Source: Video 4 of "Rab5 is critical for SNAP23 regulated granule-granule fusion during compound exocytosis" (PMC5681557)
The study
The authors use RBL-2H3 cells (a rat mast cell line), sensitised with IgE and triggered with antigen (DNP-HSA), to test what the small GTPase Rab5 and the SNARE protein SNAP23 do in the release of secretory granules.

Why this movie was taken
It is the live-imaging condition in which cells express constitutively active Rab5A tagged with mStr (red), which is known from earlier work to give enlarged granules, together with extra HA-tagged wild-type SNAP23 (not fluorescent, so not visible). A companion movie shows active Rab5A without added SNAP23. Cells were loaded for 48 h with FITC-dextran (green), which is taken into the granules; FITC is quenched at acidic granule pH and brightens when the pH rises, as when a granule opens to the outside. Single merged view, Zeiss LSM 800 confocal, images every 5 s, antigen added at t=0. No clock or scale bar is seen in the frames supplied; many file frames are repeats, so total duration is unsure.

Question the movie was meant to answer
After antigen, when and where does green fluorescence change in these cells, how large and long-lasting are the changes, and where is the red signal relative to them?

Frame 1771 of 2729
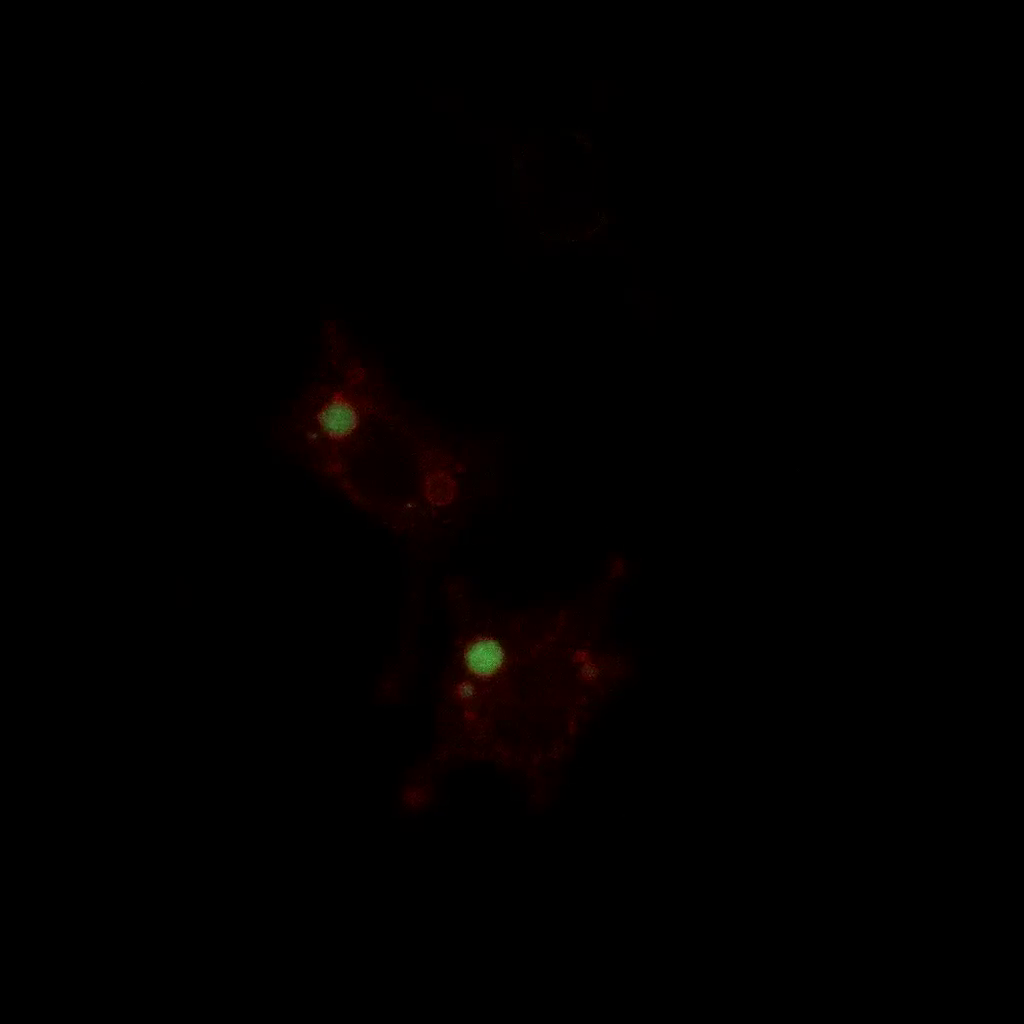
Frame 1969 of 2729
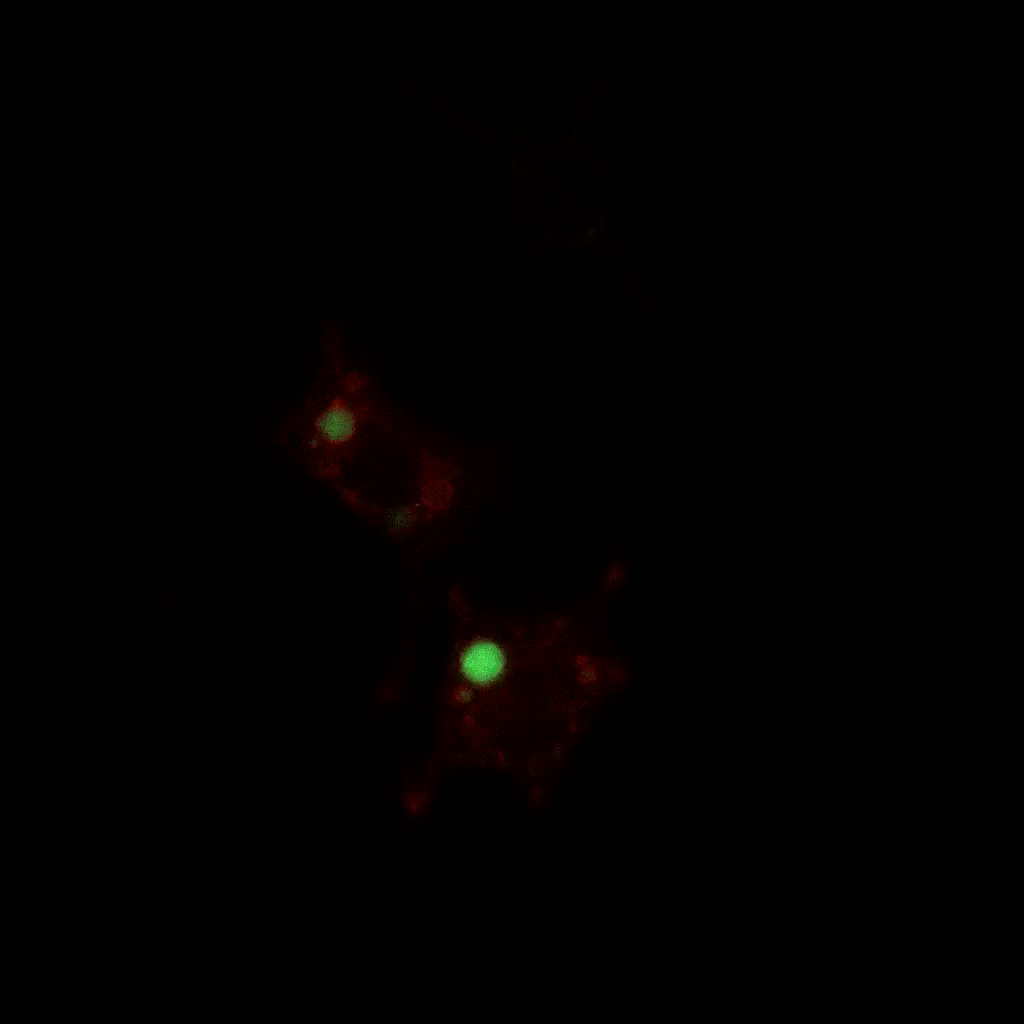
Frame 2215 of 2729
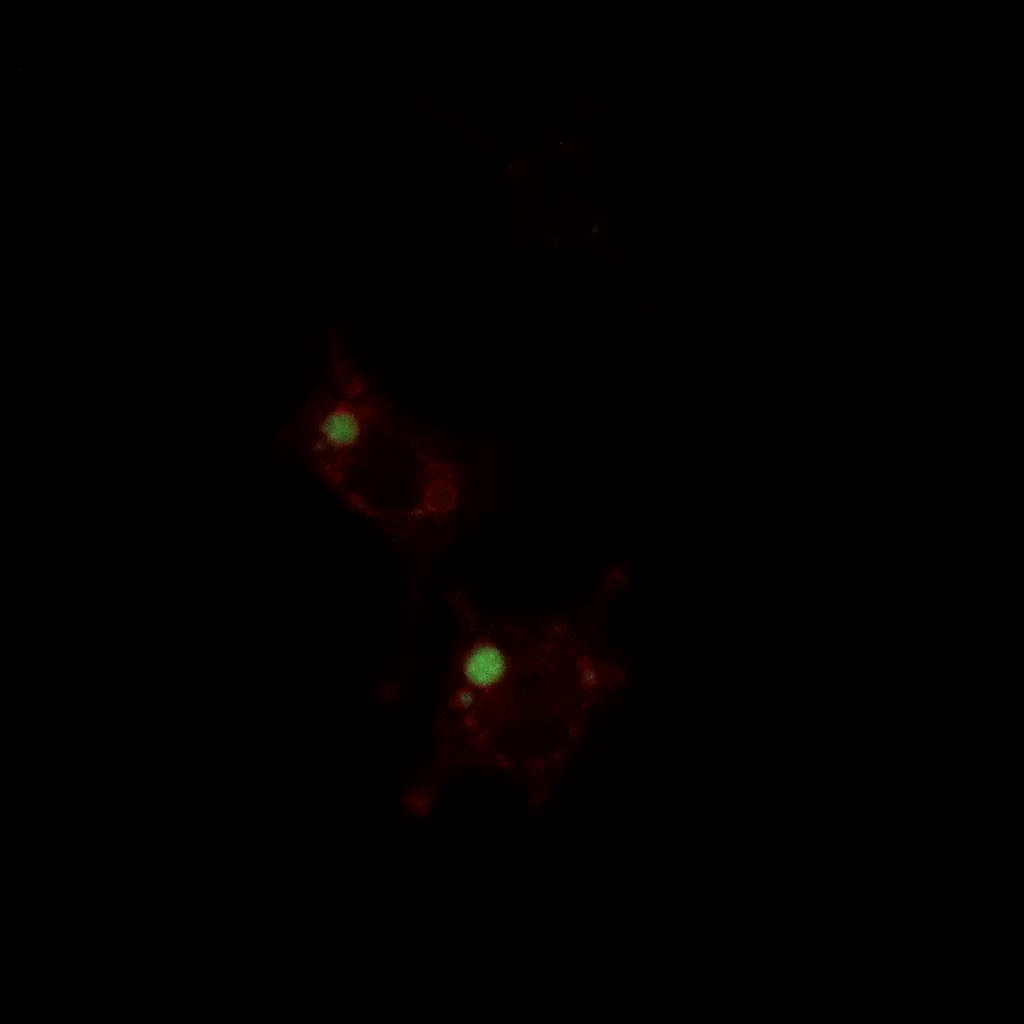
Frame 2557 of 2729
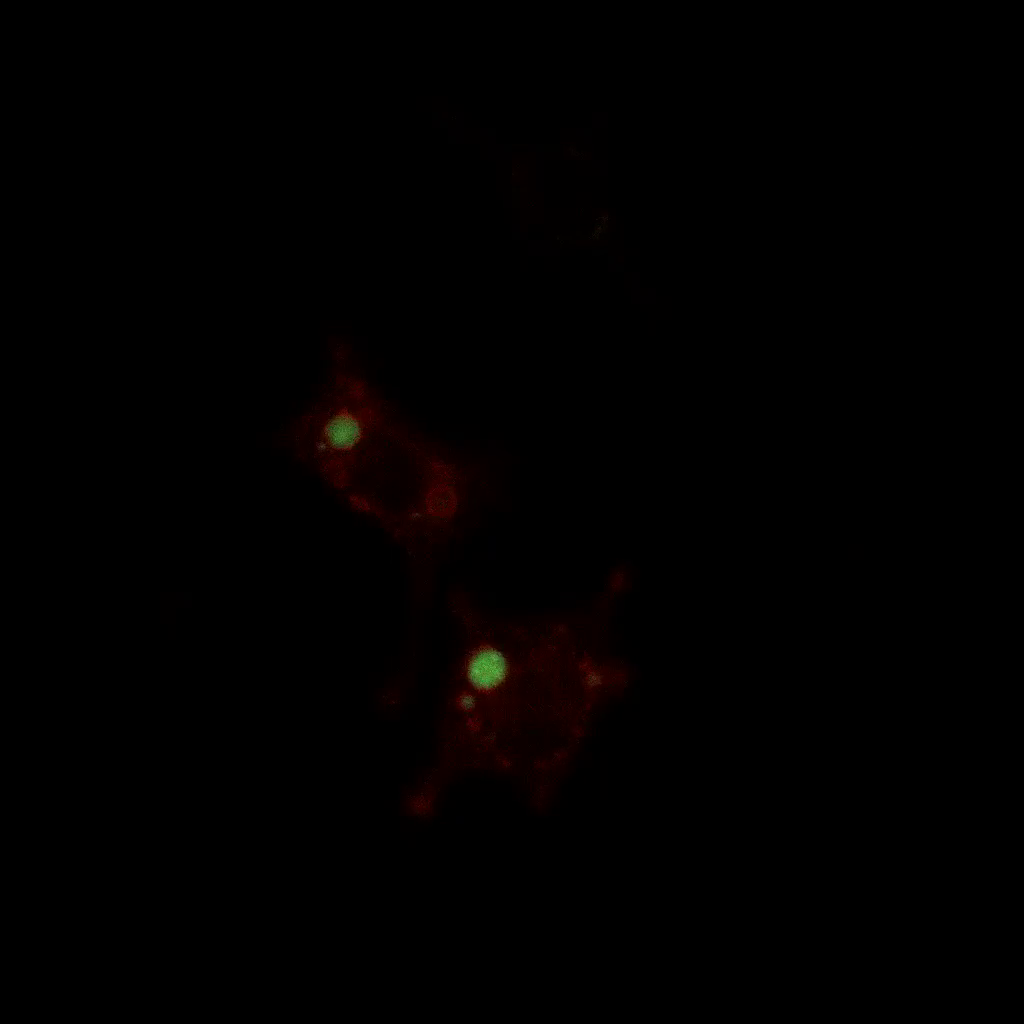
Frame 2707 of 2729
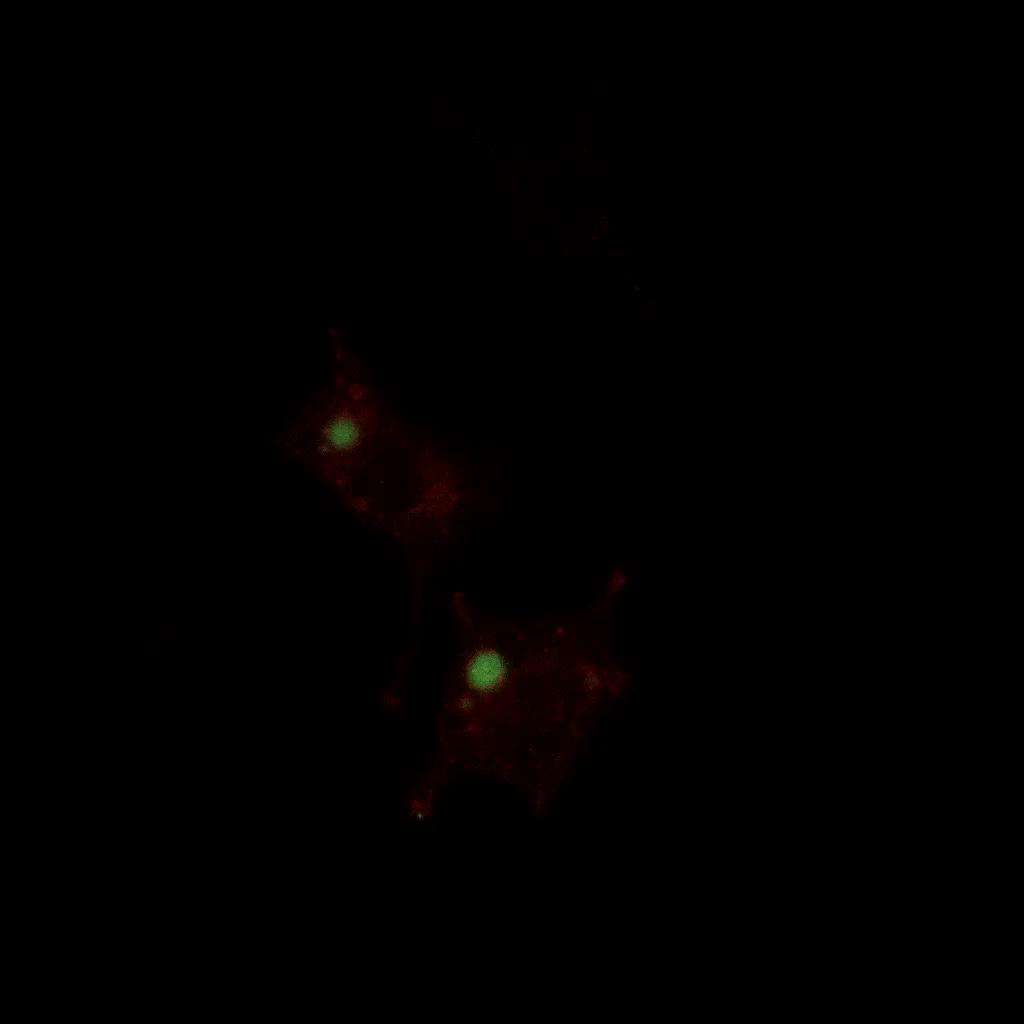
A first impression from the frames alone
The large compartment brightens and widens together, then partly reverses both without emptying. Seen: between 1946 and 1969 the already lit compartment becomes much brighter and wider, stays so through 2024, is still bright at 2102, and by 2180-2215 is dimmer and narrower but still full. The small body below it and the upper cell's filled compartment do not follow, which argues against focus. Established: granule swelling follows pore opening in other mast cells. Inference: a transient pore could admit water and raise pH, then close. Reversible swelling with retained cargo is not the expected full discharge. A second alkaline granule crossing above or below, or merging briefly, is the main alternative; the roughly concentric widening argues against a side-by-side neighbour.

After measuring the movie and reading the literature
Mast-cell granule brightens, widens, then partly reverts
In one movie, one giant mast-cell granule that was already glowing became about 40% brighter and looked about 18% wider for roughly two to four minutes, then returned to its old brightness and lost more than half of the added width without emptying; the cause was not tested.

Not tested, and not testable here: no medium dye, membrane label or z-stack exists, so neither a pore nor the true diameter is shown. The evidence is one event, in one of two giant lit granules followed, in the one movie of this condition.

What is seen is clear. The lower cell's granule, already lit, brightens between frames 1946 and 1971 from about 137 to 189 grey levels, and its half-maximum radius rises from 16.7 to 19.8 px. It stays so until about 2141, then returns to 140 and 17.7 px. Brightness reverts fully, while 54-65% of the added radius is lost, by raw profile, fits and red outline. It does not empty. The first reader's observation is confirmed.

The widening is not a threshold effect: a brightness-only model fails, and gamma decoding leaves a 17-19% gain. The upper granule and small body do not step, although shared dips occur just before the rise and during the fall. The upper granule brightened and widened too, earlier, without a paired fall, so only the reversal distinguishes this event.

The main optical rival is the granule moving in depth. Movement alone fits 1.9-4.3 times worse than a size change, but movement plus brightening fits nearly as well at tight axial blur, and lumen red becomes ring-like as an equatorial view would. Brightening is therefore firm; swelling is probable only.

Biologically, swelling alone dilutes dye. A larger, brighter lumen must have become more alkaline or gained dye. A pore that opens or widens and then narrows or closes is the leading inference, at about 45%. Granule fusion with later loss (20%), brightening with axial motion (15%) and an overlapping second granule (10%) remain.

The paper analyses the upper cell of this movie at 14-18 min (Fig. 6e-h) and not this event; pooled counts may include its rise. It does name matrix swelling after fusion. The nearest opened result is swelling with retained cargo after transient fusion of Weibel-Palade bodies; expanding and constricting pores are known for large secretory vesicles (abstract). What is left as new is a single coupled rise and partial reversal in an already alkaline mast-cell granule. The interval is uncertain: Fig. 6f implies about 7.5 s per image rather than 5 s, giving a plateau of 2.4-3.5 min.

No clean repeat was found, and tests in other movies were weak or failed. It is a new case of a known kind, worth testing with an impermeant dye and z-stacks.

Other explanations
Judged shares, mutually exclusive, with the best explanation at 45%.
1. Granule-granule fusion adding content, then partial loss: 20%. For: promoted by this condition; some added radius stays. Against: no partner or figure-of-eight seen in the plane; brightness reverts fully.
2. Real brightening plus about 1 um axial motion, no swelling: 15%. For: with the same number of parameters it fits nearly as well at tight blur (display rms 1.46% against 1.29%; gamma-decoded 1.35% against 1.25%), and lumen red falls. Against: the gap widens at broader blur (2.17% against 0.68%; 1.38% against 0.76%). Fits were capped at 25 evaluations, so convergence is not assured.
3. Second alkaline granule above or below: 10%. For: single plane. Against: concentric enlargement, red outline follows.
4. Pure axial motion: 5%. Against: rms 5.5/3.8/2.2/2.8% versus 1.29/1.26/1.03/0.68%, though it has two fewer parameters. Radius-against-core log slope is 0.42 (rise) and 0.36 (fall), against 0.11-0.25 elsewhere.
5. Stage focus, gain or display: 5%. Against: neighbours do not step. For: shared dips occur near the rise and during the fall.

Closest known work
PMC5681557 (opened): same movie; states that the matrix swells after fusion and depicts kiss-and-run re-quenching; does not report reversal of size and brightness in an already bright granule.
PMC4169479 (passages opened): nearest known. Weibel-Palade bodies after transient fusion keep cargo, swell (>2 times surface area), acquire plasma-membrane components and support cumulative exocytosis. Differs: endothelial; in passages read, no paired re-shrinking and re-dimming.
PMC10501449 (abstract only): pores of large Drosophila salivary vesicles expand, stabilise and constrict. PMC6442490 (abstract only): mast-cell compound exocytosis review. Zimmerberg 1987 and Breckenridge & Almers 1987 are cited in a check for swelling; not opened.
Left as new: one example of coupled brightening and apparent widening that partly reverts in an already alkaline giant Rab5A-positive mast-cell granule. The literature search was limited to open papers.

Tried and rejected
Rejected: brightness-only widening and clear saturation; dependence on display gamma; field-wide focus as sole cause (whole-field dimming at about 793-850 and 2700 behaves differently). Disfavoured: pure axial motion. Not rejected: axial motion plus brightening; hidden partner or overlapping granule.
Against or weak: red unmixing is uncertain but shows lumen red falling; shared dips near the event; the screen caught the rise but missed the fall at cut-offs 0.77 and 0.90 because adjacent windows fell just short, though plateau-to-post means are 0.74 and 0.90; the upper granule also brightened and widened, without a paired fall, so coupled brightening and widening is not unique. Video 3 tracking failed. Earlier crops were misplaced and one script failed.

